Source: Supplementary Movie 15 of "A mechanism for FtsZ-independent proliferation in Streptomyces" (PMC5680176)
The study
The authors compare wild-type Streptomyces venezuelae, a bacterium that grows as branching hyphae, with a mutant lacking the cell division gene ftsZ. They film how the mycelium responds to mechanical or enzymatic damage.

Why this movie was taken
It is the second wild-type example in the lysozyme experiments. Wild-type spores were loaded into a CellASIC ONIX microfluidic chamber and grown in TSB medium at about 32 °C. Lysozyme, which degrades the peptidoglycan cell wall, was supplied in the flow at increasing concentrations (0, 1, 10, 100 and up to 1000 µg/ml); the times of the steps are not stated. Single panel, phase contrast, 100x objective, no fluorescent marker: intact cells look dark, and cells that have lost their contents look pale. Images were taken every 5 min (146 frames in the file). No clock or scale bar is visible in the frames supplied. The paper does not identify the cross-shaped objects in the background.

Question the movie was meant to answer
How does a wild-type mycelium respond to lysozyme, and where and when do any changes occur along the hyphae?

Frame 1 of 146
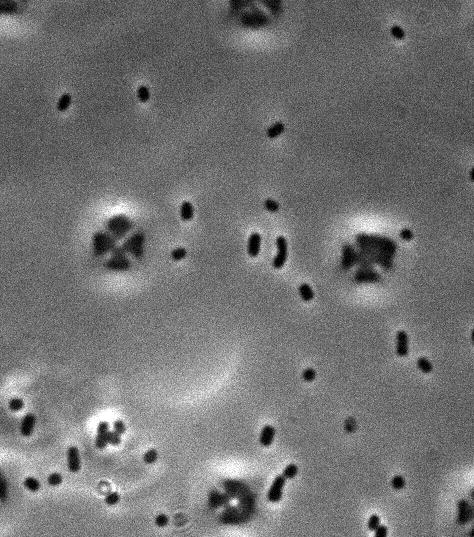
The wild-type spores are at the very start of their life cycle, before any mycelium exists. They lie scattered through the chamber as short, dense ovals; the longer rods are probably spores still joined end to end or slightly elongated ones, and a few sit in small clumps. None has a visible germ tube. Nearly all are dark, so they hold dense contents; in Streptomyces, darkening from the bright dormant state accompanies water uptake early in germination, so these have probably already begun, although that step is not shown. A few paler or ring-like bodies could be empty spores or out-of-focus material.

From other work, each spore should send out one or two germ tubes that lengthen only at their tips, where the DivIVA-based polarity complex directs insertion of new peptidoglycan, and that branch by setting up new tips. FtsZ builds occasional cross-walls, dividing hyphae into long compartments without separating them. The wall bears turgor along its whole length, and lysozyme cuts its glycan strands. The experiment therefore asks where the wall gives way first, whether cross-walls confine the loss of contents, and whether surviving compartments regrow. Nothing here yet suggests lysozyme damage. The cross-shaped objects are unidentified, possibly chamber supports.

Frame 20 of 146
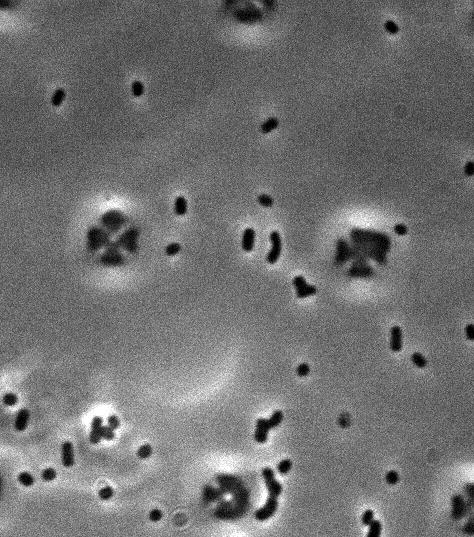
A few spores have broken symmetry and begun polar growth, while most have not. Over about 95 minutes, three put out dense outgrowths as wide as, or slightly narrower than, the spore, and they start one after another. The elongated spore beside the lower cross-shaped object is first, tapering at its lower end within about 25 minutes, and is now a bent filament that appears to have extended at both ends. The spore above it shows a shoulder by about 35 minutes, which is now an outgrowth roughly a spore length long. The one nearer the middle of the field bulges only at about 65 minutes, and its outgrowth is still about half a spore length. Each remains attached at a defined site, as expected if DivIVA has gathered there and is directing new wall synthesis, though neither protein nor wall is labelled.

The remaining spores, including most of the longer rods, scarcely changed. Those rods are therefore more likely joined or naturally long spores than cells already elongating, and dark contents alone do not predict prompt outgrowth. Germination is simply asynchronous. No cell has paled or burst, so there is still no sign of lysozyme damage.

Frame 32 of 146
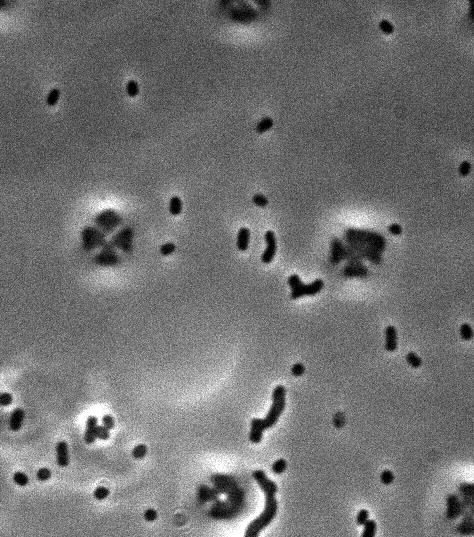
The three germlings that had already broken symmetry account for essentially all the growth in this hour, and that growth looks polar. In the germling above the lower cross-shaped object, the spore body and the kink where the tube emerges keep their shape, while the far end advances by a little over a spore length and speeds up by about half from the first 30 minutes to the second. Diffuse insertion along the sides would have stretched those older parts too, so new wall is probably being added near the tip, with turgor driving expansion there.

The oldest filament advances mainly at its lower end, now out of view, while its other end barely moves. The bipolar growth suggested earlier is therefore not clearly continuing. The central germling extends more slowly and curves, so individual tips differ in rate.

No other spore, including the long rods, has clearly germinated. The germlings remain dense and unbranched, with no bulging or loss of contents. Either lysozyme is not yet present, or its dose is too low to visibly affect these growing walls.

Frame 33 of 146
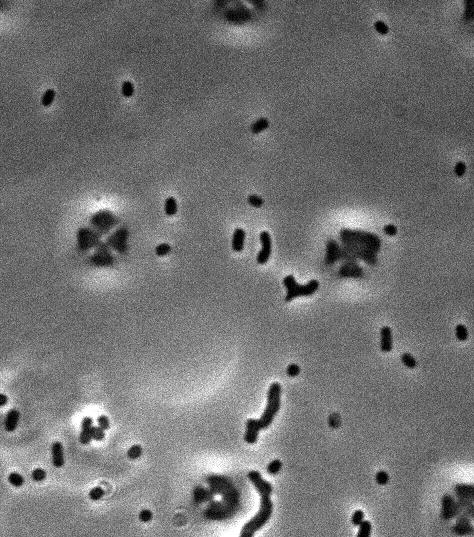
Polar growth continues over these 5 minutes, clearest in the germling above the lower cross-shaped object. Its free tip advances by perhaps a fifth of a spore length relative to neighbouring spores, while the spore body and kink hold their shape. That fits continued wall insertion close to the tip, though one interval is too short to establish a change in rate. The whole field shifts together with the fixed structures, so the other spores have not moved or grown.

The central germling has a slightly more pointed lower corner on the side away from its curved tube. This could be the start of a second outgrowth, which would need a new polarity site, but the change is close to what neighbouring frames can resolve, so it needs confirming.

The visible end of the oldest filament stays put, and the ungerminated spores are unchanged. No cell pales, swells or bursts, so there is still no visible lysozyme damage.

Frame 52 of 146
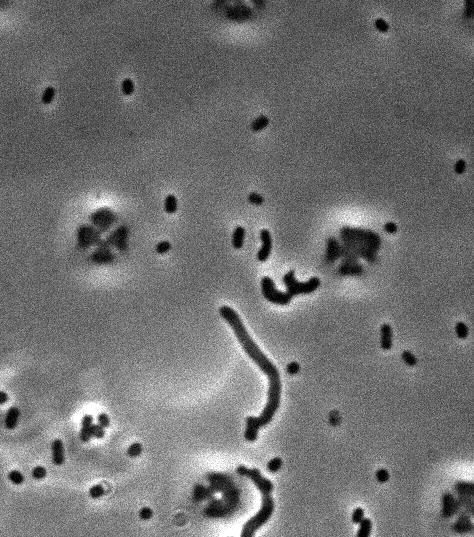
The mycelium is now being built by polar growth, with tips starting and stalling independently. In the germling above the lower cross-shaped object, the tip advances about five spore lengths in 95 minutes, markedly faster than before, and still speeds up slightly. Its bend beside the small spore stays where the tip turned, and the base keeps its shape, further evidence that sidewalls stop extending once laid down. A growing cell can probably supply more wall precursors and membrane to its single tip.

The central germling's suspected second outgrowth is confirmed: it becomes a curved tube about two spore lengths long while the first tube almost stops, perhaps because polarity proteins or precursors favour the new tip. Late in the interval, the oldest filament pushes a narrow projection from its quiet upper end, so the earlier doubt about bipolar growth needs revising: that end had paused, or has formed a new tip.

Other spores remain ungerminated, and nothing bursts or empties, so lysozyme, if present, has no visible effect yet.

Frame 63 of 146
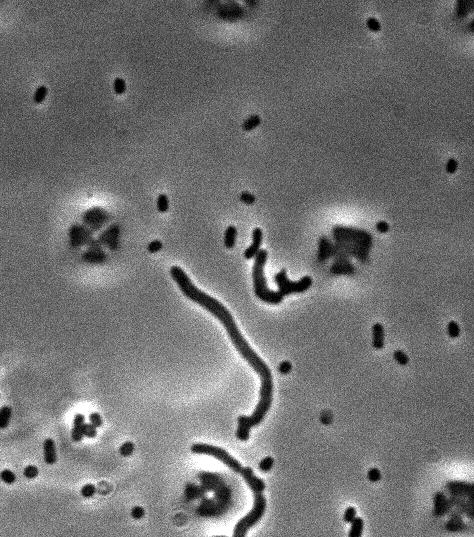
The germlings keep extending by polar growth over these 55 minutes, and more of their tips are now running at full pace. In the germling between the central one and the lower cross-shaped object, the tip advances by a little over three spore lengths, at about its earlier rate or slightly faster, while its older bends and base keep their shape. The oldest filament's narrow upper projection becomes a smooth tube about two and a half spore lengths longer, so that end now holds an established polarity site.

In the central germling, the second tube lengthens by roughly one and a half spore lengths, but the first tube and short stub stay still. Late in the interval the growing tip meets the nearby curved rod, and the rod's near end swings aside. The rod is probably being pushed passively: turgor behind an expanding tip can exert real force.

The hyphae remain dense, with no swelling or emptying, so lysozyme has no visible effect yet.

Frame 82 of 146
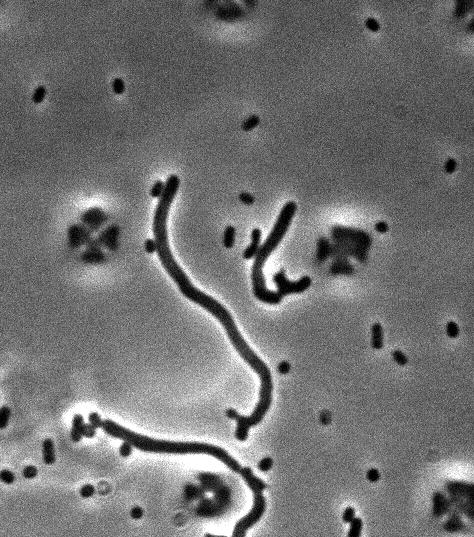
Polar growth continues at a steady pace, and the mycelium adds a new growth site. In the germling above the lower cross-shaped object, the tip advances about five spore lengths in 95 minutes, close to its previous rate. Late on, a narrow projection emerges from the far side of its spore body and becomes a short, thin tube. This probably marks a new DivIVA-based polarity site, much like the thin start of the oldest filament's upper tube, which itself gains about five spore lengths. The central germling's second tube extends about three more, while its first tube and stub remain still.

The advancing tips push small spores aside. The long germling displaces one, then drives another ahead before slipping past it, supporting the earlier view that turgor-driven expansion moves passive neighbours. Its curves near these contacts may partly be deflections.

Hyphae stay dense and smooth, so lysozyme still causes no visible failure. Phase contrast does not resolve cross-walls here.

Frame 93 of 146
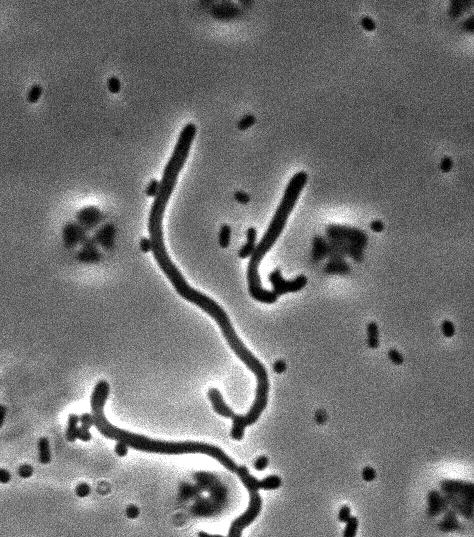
The wild-type mycelium is still growing at its poles and starting new growth sites, with no sign that lysozyme has weakened any wall. Over 55 minutes the long germling's tip advances about three spore lengths, close to its earlier rate, while the two spores beside its older sidewall keep their places along it. The central germling's active tube gains nearly two, and its first tube and stub stay still.

The oldest filament's upper tip, having met the spore clump, turns sharply and grows away from it, so growing wall can probably be redirected by an obstacle that does not yield.

The long germling's thin second tube is now an established hypha: it lengthens by over a spore length, curves and swells beyond its narrow base. On the oldest filament, a small point near the original spore becomes a rounded outgrowth with a narrow neck, likely a further DivIVA-based polarity site. This swelling is confined to new tips on dense cells, so it looks like outgrowth rather than wall failure.

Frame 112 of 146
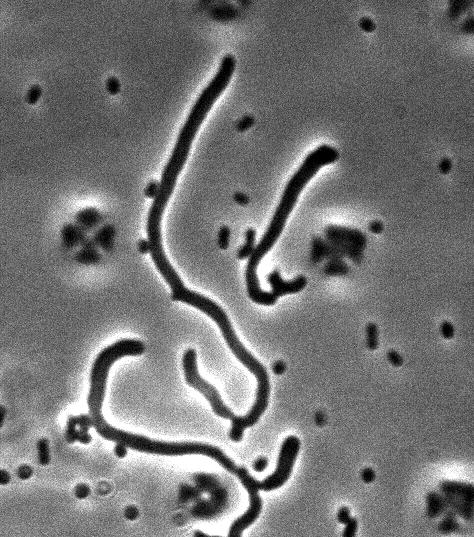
The wild-type mycelium now begins to branch from an established sidewall while its existing tips keep growing. Near the end of these 95 minutes the long germling forms a small pointed bump on the outer side of an old bend, far behind its tip. This is probably a lateral branch starting at a new DivIVA-based polarity site; in other work such sites favour strongly curved membrane. The cell stays dense there, so local wall failure seems less likely, but continued extension must confirm it.

The long germling's tip advances nearly five spore lengths, and the oldest filament's upper tip about four. That tip curves in open space, so steering does not always need an obstacle. The oldest filament's rounded outgrowth becomes a broad hypha, confirming it as a growth site, and the long germling's slender second tube also lengthens, though it looks paler than its parent.

The central germling's tip broadens and turns late on, perhaps through disturbed polarity or early wall stress. No hypha empties or bursts, so lysozyme damage remains unproven.

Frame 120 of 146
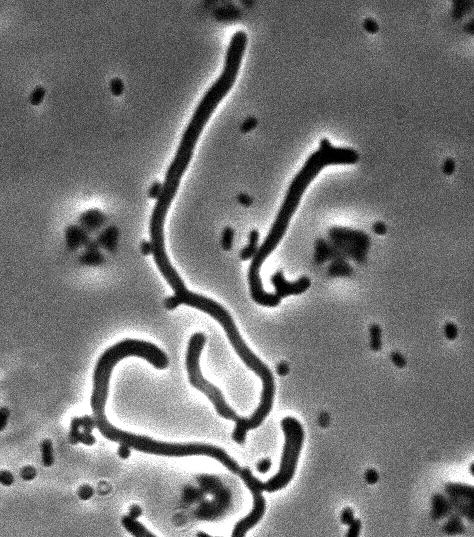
The wild-type mycelium is now branching actively. The long germling's bump at the old bend has become a rounded knob on a narrow neck while the parent wall beside it keeps its shape. That confirms a lateral growth site, rather than a local wall failure.

The central germling's broadened tip resolves into two: a narrower tube carries on sideways by nearly a spore length, and a small point emerges just behind it on the opposite shoulder. In other work, the DivIVA complex at a tip can split and leave a small cluster behind that starts a branch. That probably explains this pattern, and it makes the wall stress suggested earlier less likely.

Established tips keep advancing by roughly one to one and a half spore lengths in 40 minutes, and the oldest filament's upper tip continues to curl. A dense hypha of uncertain parentage enters from the lower edge. The long germling's second tube stays paler along its older part but still grows, so it has not lysed. No compartment empties, so there is still no clear lysozyme damage.

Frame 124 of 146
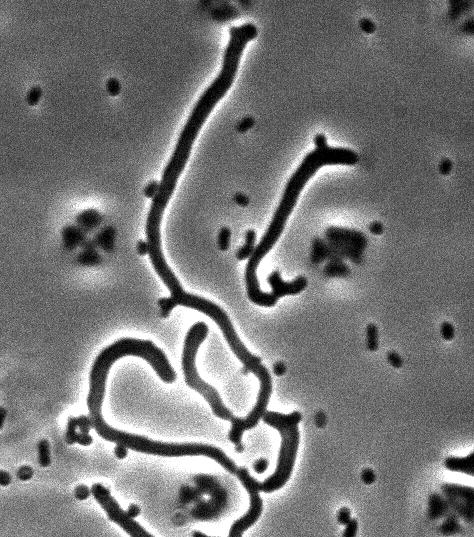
Several wild-type hyphae now reorganise their tips at almost the same time. The oldest filament's broad hypha flattens at its end, then sends one arm sideways toward the long germling and raises a small point on the opposite shoulder, repeating the central germling's earlier pattern. The long germling's leading tip also widens and turns, but it has just reached the cross-shaped object ahead of it, so contact may explain that change. Its side knob becomes two-pointed, its spore body starts a narrow projection, and small bumps, one faint, appear on both sides of an older sidewall bend.

Such near-synchrony across separate germlings suggests a shared trigger. In other work, the kinase AfsK phosphorylates DivIVA, and excess AfsK breaks up the tip complex and gives multiple branches (reviewed in PMC13432765). A lysozyme step could stress the wall and act through this route, but the dose timing is unknown, so this is a guess and ordinary branching could contribute.

The response is not uniform: the central germling's turned arm slows to about half its earlier rate, yet the oldest filament's curled tip still gains about a spore length. No compartment empties, so growth is being redirected without visible lysis.

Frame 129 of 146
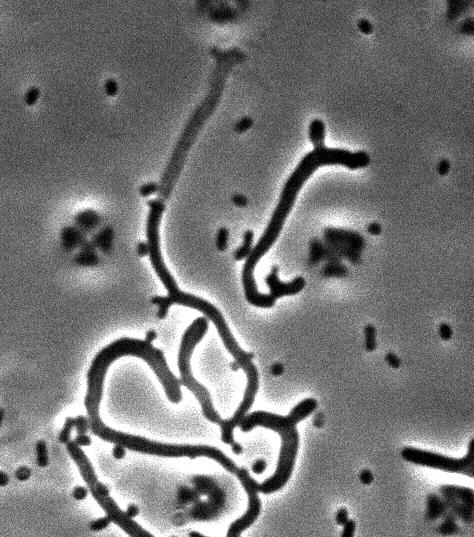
The first compartment has lysed, and a cross-wall has probably saved the rest of that hypha. The long germling's leading compartment, whose tip had widened and turned against the cross-shaped object, is still dense at one time point and a pale ghost 5 minutes later. Its tip draws back by about a spore length, leaving it roughly an eighth shorter and also thinner, as expected when turgor escapes and the stretched wall recoils. Paling stops abruptly beside the sidewall spores, and the hypha behind stays dense for the next 10 minutes, so an FtsZ-dependent cross-wall probably seals it there, though the septum itself is not resolved. The ghost keeps its tubular shape, suggesting a local breach rather than dissolved wall. Faint material appears beside its tip, so the breach was probably near there, although it is not visible itself.

Surviving cells keep growing. The oldest filament's shoulder point becomes a second side arm that heads away from the long germling. The long germling's side knob forks further, the central germling's side point swells into a narrow-necked knob, and its long-quiet stub sprouts a thin tube. The curled hypha starts a bump on its bend. Lysozyme is the likely cause of the lysis, although the dose timing is unknown.

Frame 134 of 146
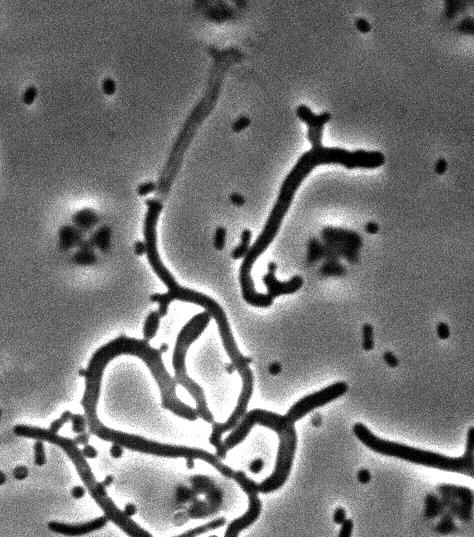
The wild-type mycelium survives its first lysis, because the loss stays within one compartment while growth continues elsewhere. Over 25 minutes the long germling's ghost stays empty and the hypha behind it stays dense, which strengthens the case for a sealing cross-wall. No clear new tip has grown from that boundary.

Polarity keeps being redistributed. The central germling's side knob flattens, then forks into two arms, while its turned arm has fully recovered from its slow spell and gains nearly a spore length, its fastest advance since turning. The thin tube on its stub ends in a small knob. The curled hypha's tip turns again beside its neighbour, its bump swells into a narrow-necked branch, and small points appear elsewhere along its older sidewall. Sidewall initiation far behind tips fits the suggested wall-stress response through AfsK, although DivIVA is unlabelled and ordinary branching could contribute.

Other tips extend steadily. The oldest filament's first arm slips beneath the long germling's spore body, its second side arm grows into open space, and hyphae near the field's edges lengthen. No further compartment empties, so wall synthesis apparently still keeps pace with any lysozyme damage in these cells.

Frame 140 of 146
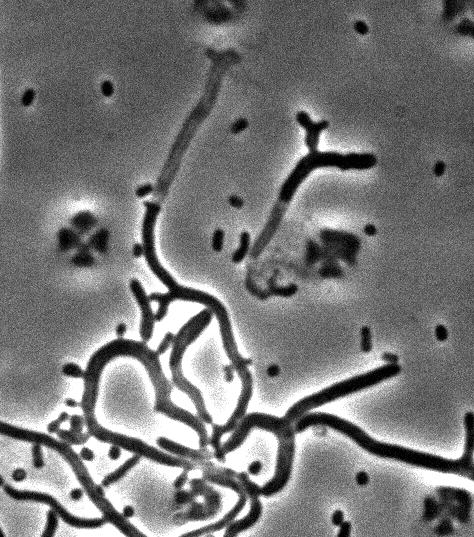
Cross-walls now probably save the tip end of a hypha rather than its base, and the damage shows before the burst. Five minutes into this half hour the whole central germling recoils while still dense: its turned arm draws back by about a quarter of a spore length, its fork shrinks, its curved base pulls inward and its first tube pales for a time. Neighbouring hyphae keep extending, so turgor has probably fallen in this germling alone, perhaps through a small leak. Its arm and fork, growing until then, do not extend again.

Twenty minutes later the straight older stretch empties within 5 minutes, releasing a granular cloud, probably cytoplasm, beside the curved base. The base pales in the next 5 minutes, while the first tube is still dense. Paling ends abruptly partway along the hypha, so an unresolved septum probably seals the dense arm and fork. As the recoil reached both sides of that boundary, pressure may have crossed it first; septal junctions are known in another Streptomyces (PMC7541840). The cloud suggests a breach in old sidewall, not at a tip.

Elsewhere growth is vigorous. The oldest filament's second side arm gains about three spore lengths and pushes a dense spore, which pales within 5 minutes. The curled hypha's sidewall points become necked branches, one now a longer hypha. A hypha near the lowest crossing also pales late; overlap leaves lysis there uncertain.

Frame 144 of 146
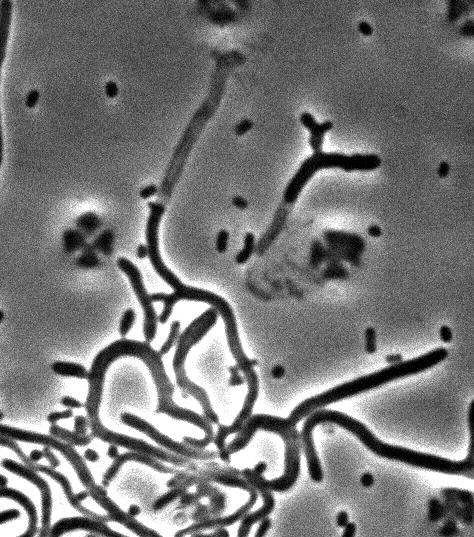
Wild-type survival now depends on sealed remnants holding while other cells outgrow the damage. In the central germling, the first tube, the last dense part of the old end, now pales over about 15 minutes, and the curved base breaks into granular scraps. The straight stretch beside it stays a pale tube, like the long germling's ghost, though detached from the base, so wall is lost unevenly, perhaps where lysozyme has digested it most or where the breach lay. The dense turned arm and fork stay intact but arrested, and no tip emerges from either lysis boundary. Sealing preserves a compartment without yet restarting its growth.

Elsewhere polar growth is brisk. The oldest filament's second side arm gains about two and a half spore lengths in 20 minutes, and the curled hypha's necked branches lengthen. The oldest filament's first arm, having passed the long germling's spore body, probably supplies the hypha now growing inside the curled hypha's loop. A hypha ending against the oldest filament turns and grows alongside it, another likely contact deflection. More hyphae enter from the margins. The pale region at the lowest crossing does not clearly spread, making overlap as plausible as lysis.

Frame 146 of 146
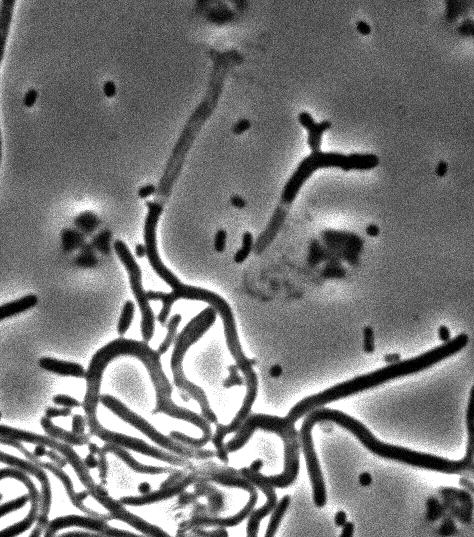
The wild-type mycelium ends the movie growing through its intact tips, while the lysed compartments stay lost. In these 10 minutes the oldest filament's second side arm gains about one and a half spore lengths, while the paled spore beside its older sidewall keeps its place, as expected when only the tip advances. The hypha inside the curled one's loop grows until it meets the inner wall, and the necked branches on the outside lengthen, so the new sites are productive.

Neither lysis boundary has produced a tip. The long germling's dense stretch still stops at the ghost, and the central germling's turned arm and fork remain dense but arrested, while its scraps thin further. Sealing, probably by cross-walls, keeps compartments from emptying, but regrowth from these edges is not seen. Intact cells, including another hypha entering from the margin, supply the growth instead.

At the lowest crossing a dense tip lengthens beside the pale material, so that hypha is intact, although lysis of a neighbour remains possible. Lysozyme's effect is therefore patchy, and the role of AfsK remains a guess.

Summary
Wild-type *Streptomyces* grows by adding wall mainly at tips, while turgor loads the whole wall. A few spores germinate within about 1.6 h, and most never do. Tips extend, pause and restart independently, and old sidewalls keep their shape. From about 9.2 h, and widely by 10.2 h, tips widen, turn or split, and small necked outgrowths arise on tips and old sidewalls.

At about 10.5 h the long germling's leading compartment empties within one 5-min interval, leaving a tubular ghost. At about 11.2 h the whole central germling recoils while still dense and stops growing. At about 11.5 h its straight older stretch empties, then its curved base, then its first tube by about 11.8 h, leaving a ghost and granular scraps. Each time the loss stops abruptly and the neighbouring stretch stays dense to the end, about 12.1 h. FtsZ-dependent cross-walls probably form these seals, though none is resolved. In other work, wild-type *S. venezuelae* hyphae have a cross-wall every 20–30 µm (PMC8748795).

Neither lysis boundary regrows. Other hyphae, including the oldest filament's second side arm and several of the new branches, carry growth on.

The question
The movie answers this partly. The mycelium responds to damage by losing single stretches of hypha, while sealed neighbours and other hyphae persist. Frame 129 shows loss at the tip end of one hypha; frames 140 and 144 show loss at the basal end of another, so lysis is not restricted to tips. Tip splitting and sidewall outgrowths come first (frames 112 to 124) and continue afterwards, so altered polarity may also be part of the response.

The companion movies help. In the other wild-type example (Movie 14) a swollen leading stretch also ends as a ghost with a sharp boundary. In the *ftsZ* mutant (Movie 16) most of the visible mycelium pales within one 5-min interval. That contrast supports sealing by division-dependent walls, although the doses at those moments may differ.

The movie does not show at which concentration anything happened, since step times are unknown. It also cannot prove that lysozyme caused the branching, or resolve the cross-walls.

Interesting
1. Separate germlings reorganise their tips and sidewalls almost together, before any visible lysis. This could be a wall-stress response, perhaps through AfsK acting on DivIVA. Timing is clear; cause is a guess. The long germling's tip had also just met a fixed object, and tip splitting is not obvious in Movie 14, although fresh side branches also multiply in Movie 16 before that mycelium lyses. Test with DivIVA-mCherry, logged lysozyme steps, a no-enzyme control and an *afsK* mutant.

2. The central germling's arm and fork grow until the whole germling recoils, about 20 minutes before any of it empties, then stay dense but arrested. A slow leak may therefore lower turgor before the burst, on both sides of the later seal. The order is clear in this one hypha; the leak is a guess. Test with reporters of membrane potential and wall synthesis, then wash out lysozyme and watch for regrowth.

3. Most spores neither germinate nor clearly lyse over 12 h, although nearby hyphae burst. One dense spore pales within 5 minutes as the side arm's tip pushes against it, so contact may open a weakened spore. Spore walls or coats may resist lysozyme, or these spores may be inviable. Persistence is clear, the explanation uncertain. Test with viability dyes, enzyme-free germination counts and spore-coat mutants.

